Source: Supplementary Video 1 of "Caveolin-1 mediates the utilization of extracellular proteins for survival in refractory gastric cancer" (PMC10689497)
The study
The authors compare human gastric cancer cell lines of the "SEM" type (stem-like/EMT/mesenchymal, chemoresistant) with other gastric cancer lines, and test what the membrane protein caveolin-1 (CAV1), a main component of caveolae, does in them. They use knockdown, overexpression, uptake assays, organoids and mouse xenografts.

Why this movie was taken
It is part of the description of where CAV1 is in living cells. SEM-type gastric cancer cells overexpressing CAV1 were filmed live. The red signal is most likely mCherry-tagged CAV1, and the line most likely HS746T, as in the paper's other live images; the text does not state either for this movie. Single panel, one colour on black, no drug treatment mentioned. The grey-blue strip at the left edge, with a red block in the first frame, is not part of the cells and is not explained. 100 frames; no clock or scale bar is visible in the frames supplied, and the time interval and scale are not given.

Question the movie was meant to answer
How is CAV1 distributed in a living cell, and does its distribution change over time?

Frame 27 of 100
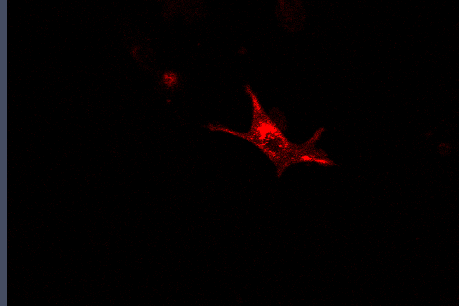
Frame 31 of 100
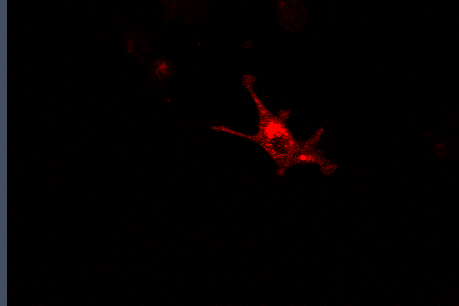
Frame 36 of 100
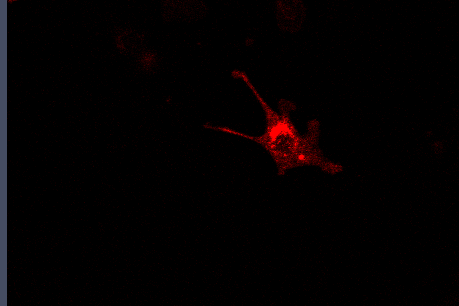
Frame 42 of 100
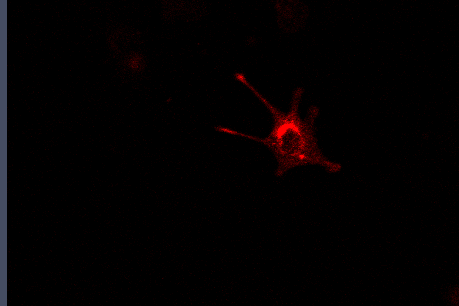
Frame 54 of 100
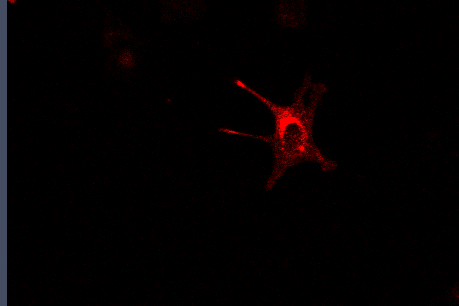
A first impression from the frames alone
The ends where CAV1 has condensed are often the places where the next lobe opens. Seen: CAV1 brightens in the narrowed tapered process and in the CAV1-rich process around frames 26-27, and lobes open at both by frame 29. The slender process retracts with a bright end at frame 57 and opens a lobe there by frames 61-63. The tapered bulb recoils at frame 85 and a broad lobe occupies that end by frames 88-91. The clumpy end of frame 97 reopens at frames 99-100. The notes describe each event but not this repeated order. Known: caveolae and folded membrane can act as a surface reserve. Inference: compacted CAV1 membrane may supply or license the next protrusion. Counter-cases exist: the tapered bulb persists for tens of frames without a lasting lobe at its tip, and the body corner protrudes from about frame 43 with no bright precursor.

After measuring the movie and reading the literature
Lobes open at some bright caveolin-1 ends
In one filmed cancer cell, 3 of 6 followed episodes showed a bulge opening at an arm end that had become bright with caveolin-1, but in 3 of 6 it opened elsewhere or the end was not bright, and counting found no clear link, so one cell cannot show that bright ends choose where bulges form.

This is one cell in one colour. A membrane dye, a CAV1 knockdown and more cells are what the causal claim needs, and none is available; there is no second movie. What can be asked is whether lobes open at ends that had become bright.

They do in 3 of 6 followed episodes. At the lower-right tip the peak falls from 176 to 59 in one frame as a lobe opens (frames 27-29). At the upper process a knob opens beyond a brightened shaft (frames 25-29). At the tail a small dim cap grows ahead of a long-bright end (frames 54-63); I had missed this one in my first draft.

They do not in the other three. The left arm compacts while recoiling: its peak rises from 99 to 156 with little change in summed signal. The dim swelling is on its basal shaft, and the lobe spreads beside and below the remnant. In the tail, a side lobe is on the shaft at frames 82-83, before recoil at 84. The late end was only moderately bright and already lobed.

Counting does not settle it. Lobes started at boundary of average brightness for their distance from the body (percentile 0.47, 21 lobes; 0.28-0.56 over settings). A few distal-lobe settings leaned bright (0.55-0.68) and an unmatched test gave 0.58-0.76; both count against my reading. Among arm ends, lobes followed 29/53 bright and 57/238 dim end-frames, which favours the finding. But the tail at frames 64-83 sweeps sideways, gaining and losing area together. Without those frames it is 12/33 against 57/238 (+0.12, -0.16 to 0.42); net of loss, with nothing removed, it is 9/53 against 54/238 (-0.06, -0.32 to 0.22). A modest bias is therefore open.

The best reading is that CAV1 gathers in narrow or retracting arms, while dimmer lobes open at many places and sometimes coincide. The lobe was dimmer than the condensed spot in 6 of 6 hand-picked pairs, though thickness may contribute. Bleb identity, tension and a reserve role are untested.

Nearest in print is PMC13213987: Caveolin-1 is excluded from expanding blebs and collects at their base. Accumulation at retracting rears is also published (PMC11509677, PMC6863396), and in the latter CAV1 knockdown had little impact on protrusions. The source paper mentions CAV1 internalization at moving pods without a measurement; Fig. 3, the Supplementary Methods and Supplementary Fig. 3 add static localisation only. I score it low: some events are real, the predictive rule is unproven, and the underlying behaviours are known.

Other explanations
1. Condensed CAV1 membrane is a reserve that unfolds into the next lobe. For: 3 of 6 episodes; f27-34 tip signal 13.3k then 13.2k as area grows. Against: it dips to 7.7k at f28 while the streak is seen to move inward, so later signal may be refilling; 3 of 6 do not fit. About 0.1; needs membrane dye and knockdown.
2. Lobe growth excludes CAV1 and leaves it at the base (consequence, not cause). For: dim caps ahead of bright ends at f28-32 and f54-63. Against: the ends were bright before the lobes; resolution cannot show invaginations. About 0.35 as a contributor, overlapping the best explanation.
3. Arm retraction triggers a local lobe whatever CAV1 does. For: f57-63, f84-91. Against: the f82 lobe precedes recoil; the f54-63 cap opens on an arm that is extending. About 0.2 as a contributor.
4. Optics: thickness, focus and clipping make narrow arms bright and thin lobes dim. Cannot be excluded for intensity contrast; it does not create the shape changes. Not testable in one channel.

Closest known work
Nearest, PMC13213987 (opened): Caveolin-1 is excluded from the expanding bleb surface and accumulates in invaginations at its base, concomitantly with growth; CAV1 overexpression reduces blebs. Same: dim lobes with bright CAV1 beside or behind. Differs: other cells, marker-resolved, accumulation during growth rather than before it.
PMC11509677 (opened): caveolae at the rear; sudden retraction with apparent accumulation; polarity reversals. Same: bright retracting ends. Differs: RPE1, cavin tags, no claim in the passages read that bright rears seed lobes.
PMC6863396 (opened): mCherry-caveolin-1 at the rear, low tension, possible membrane reservoir; knockdown had little impact on protrusions and impaired rear movement.
PMC4910015 (opened): caveolin-1 at retracting cortex in mitotic rounding.
PMC3323582 (opened): no rear accumulation in two metastatic lines, so this is not universal.
PMC3418245 (abstract only): polarized caveolin in migrating cells.
Left as new: only the unproven suggestion that prior brightness marks a future lobe site; 3 of 6 episodes.

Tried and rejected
Pixel-wise correlation: affected by dim flickering edges. Event test against convex tips: positive, but not matched for distance to the bright body. A check returned no output and was redone on a crop. End test with the whole tail f57-83 removed: rejected, because it removed real tip growth at f57-63 and two frames of the left process; replaced by a check, which gives with and without exclusion and a net version. Leftmost-point tracking fails for the upper tail at f60-68 (crop), follows the side lobe at f84-86, and fails for the left process at f47.

